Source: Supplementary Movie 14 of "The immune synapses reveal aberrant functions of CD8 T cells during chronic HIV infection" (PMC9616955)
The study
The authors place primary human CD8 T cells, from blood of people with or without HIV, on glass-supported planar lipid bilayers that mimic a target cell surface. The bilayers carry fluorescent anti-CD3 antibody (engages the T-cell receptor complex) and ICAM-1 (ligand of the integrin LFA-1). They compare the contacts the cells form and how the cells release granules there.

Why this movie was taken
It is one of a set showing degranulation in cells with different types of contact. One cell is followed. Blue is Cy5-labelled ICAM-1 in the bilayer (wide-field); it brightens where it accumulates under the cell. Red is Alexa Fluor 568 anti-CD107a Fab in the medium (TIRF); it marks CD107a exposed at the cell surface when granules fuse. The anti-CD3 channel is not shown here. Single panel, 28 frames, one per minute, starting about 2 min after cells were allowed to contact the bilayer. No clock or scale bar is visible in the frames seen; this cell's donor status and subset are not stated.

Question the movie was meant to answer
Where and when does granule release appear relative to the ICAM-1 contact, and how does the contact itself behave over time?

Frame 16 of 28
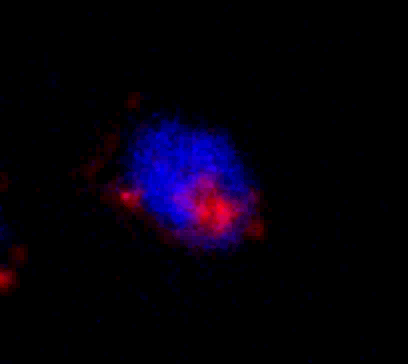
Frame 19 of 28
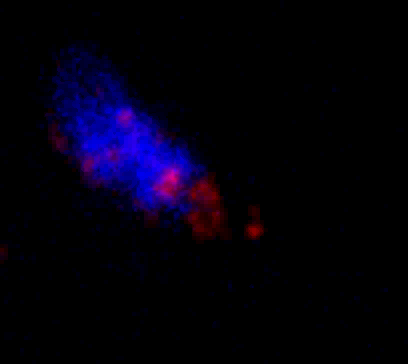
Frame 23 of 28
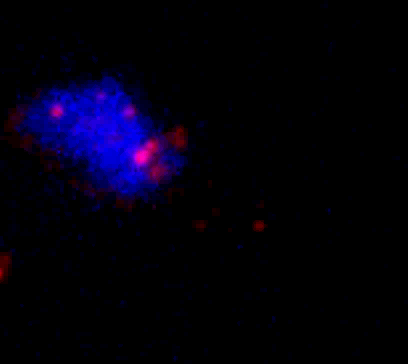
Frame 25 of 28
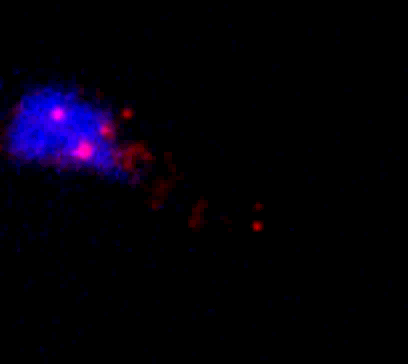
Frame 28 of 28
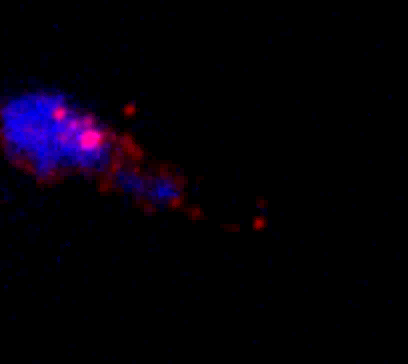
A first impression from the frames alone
Stationary CD107a foci arise at the front or edge and the cell crawls over them. Seen: one focus is already faintly present at the ICAM-1 border in frame 18, earlier than the notes state. It keeps its place to frame 28 while the adhesion passes over it and leaves it outside. A second appears in newly spread adhesion in frame 23 and also holds its place to frame 28. The large rear patch disperses and the brightest mid-adhesion focus changes position. Inference: there may be two CD107a populations, one anchored to the bilayer and born at the advancing side, the other cell-bound and collected at the rear. Front-born foci could be fused granules whose cores stick to the bilayer, anchored membrane, or fusion of a non-lytic LAMP1 compartment serving adhesion. This would be release aimed at new contact, not at the old receptor zone.

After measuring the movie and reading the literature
Crawling killer T cell leaves granule-marker spots behind
As one killer T cell crawled over an artificial membrane, three spots of the granule-release marker CD107a stayed in place, two of them ending outside its adhesion zone, but most spots that appeared at its front did not stay.

Limits first: this is one cell, sampled once a minute, with no fusion reporter, cargo stain or cell removal. The other CD107a movies opened show cells that stay put, so repetition could not be tested.

The observation stands. A CD107a focus appears near the upper border of the ICAM-1 contact in frame 18, is covered, and is outside the contact from frame 25. Relative to another fixed spot its scatter is about 0.1 µm, while the contact moves about 4 µm. A second focus switches on in frame 23, one to two minutes after the contact reached the place, and holds to frame 28; it is still under the cell, so it has not been crawled past. Neither carries anti-CD3.

The interpretation is not supported. It needs front-born foci to be anchored and rear foci to be cell-bound. A third fixed focus, unlisted by the reader, lies at the edge of the original contact in frame 12 and stays to frame 28, ending about 13 µm from the contact's centre. Part of the rear patch also stays behind with anti-CD3. Among newly seen front foci only 2 of 33 hold for a minute, and these are the two the reader picked; none of the other 31 do. Newly seen rear foci hold in 13 of 53.

Some measurements cut the other way. Among foci already seen once, 7 of 9 front and 19 of 37 rear hold, the reader's direction, though not significant and partly the same named foci. The rear excess disappears as a significant difference at a brighter threshold. During large cell steps, fixed and cell-bound models cannot be told apart for the general population. So anchoring is claimed for three foci only, and no rule about birthplace is supported.

The likeliest cause, inferred, is that exposed CD107a material sticks to the bilayer and a crawling cell leaves it. For the trail focus a retraction fibre is a serious rival, since Fig. 6c shows a thin line behind the cell.

The paper already states that kinapses release at the attachment site and then the leading edge, and its kymograph plots spots behind the contact. Supplementary Figs 2 and 12 do not show CD107a in kinapses. PMC8873490 already describes secreted particles left by departing CTLs. What remains is a live example, 1 focus followed from inside to outside, in one human CD8 kinapse.

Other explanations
1. Foci on retraction fibres or a tether still joined to the cell, about 25%. For: Fig. 6c bright field shows a thin line from the cell to the lower right along the trail foci; anti-CD3 deposits lie in that trail. Against: F1 lies off the line. It may explain F3 and not F1.
2. The first reader's two populations (anchored at the front, cell-bound at the rear), about 5%. For: both F1 and F2 arise near newly covered zones and hold; 7/9 v 19/37 among seen-before foci. Against: F3 is fixed but from the old contact; part of the rear patch stays on the bilayer with anti-CD3; 0 of 31 other new front foci hold.
3. Debris or Fab aggregates already on the bilayer, about 5%. Against: F1 and F2 sites read about zero until the contact arrives. No cell-free control is available.
4. Integrin-guided release, or fusion of a non-lytic LAMP1 compartment, as the cause of fixity, about 5%. For: LFA-1 positions secretion (PMC9184626). No cargo, force or fusion readout here; ICAM-1 fills most of the contact, so overlap is unspecific.

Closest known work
Nearest: PMC8873490 (opened). CTLs on anti-CD3 bilayers; GzmB+ particles away from cells are read as released by CTLs 'that subsequently migrated away from the initial attachment site, leaving SMAPs behind', and TIRF puncta persist at fusion sites. Same: fixed secreted puncta left by a moved cell. Differs: mouse CTLs, cargo markers, and migration inferred from fixed cells. Left as new: following a CD107a spot live in one human CD8 kinapse as the contact goes past it.
PMC9184626 (opened): pHluorin-Lamp1 degranulation at LFA-1 domains; what remains after the cell moves is not addressed in the passages read.
PMC7614748 (opened): TCR ectosomes, independent of granule release; bears on the anti-CD3 trail, not on F1/F2.
PMC7519227 (opened): NK secretions imaged after cell removal.
PMC6748831 (abstract only): TCR-rich synaptic ectosomes. PMC11473597 (abstract only): migrasomes on retraction fibres.

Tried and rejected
Drift: F1 checked against F3. The tiny F3 SD in the corrected chains of a check is circular and was not used. Strict 4 px linking gave 0 of 12 front foci persisting, and low values elsewhere (rear 0.19, mid and trail 0.33); too strict, replaced by 7 px raw linking with a shifted-position null. Backward tracking of the bright mid focus jumped to F1 and was discarded. Anti-CD3 bleed-through excluded for F1/F2. Front and rear classes follow the instantaneous travel direction, which can flip, and a smoothed ICAM-1 mask clipped at the border late on. Comparing lab with cell frame on large cell steps did not discriminate.

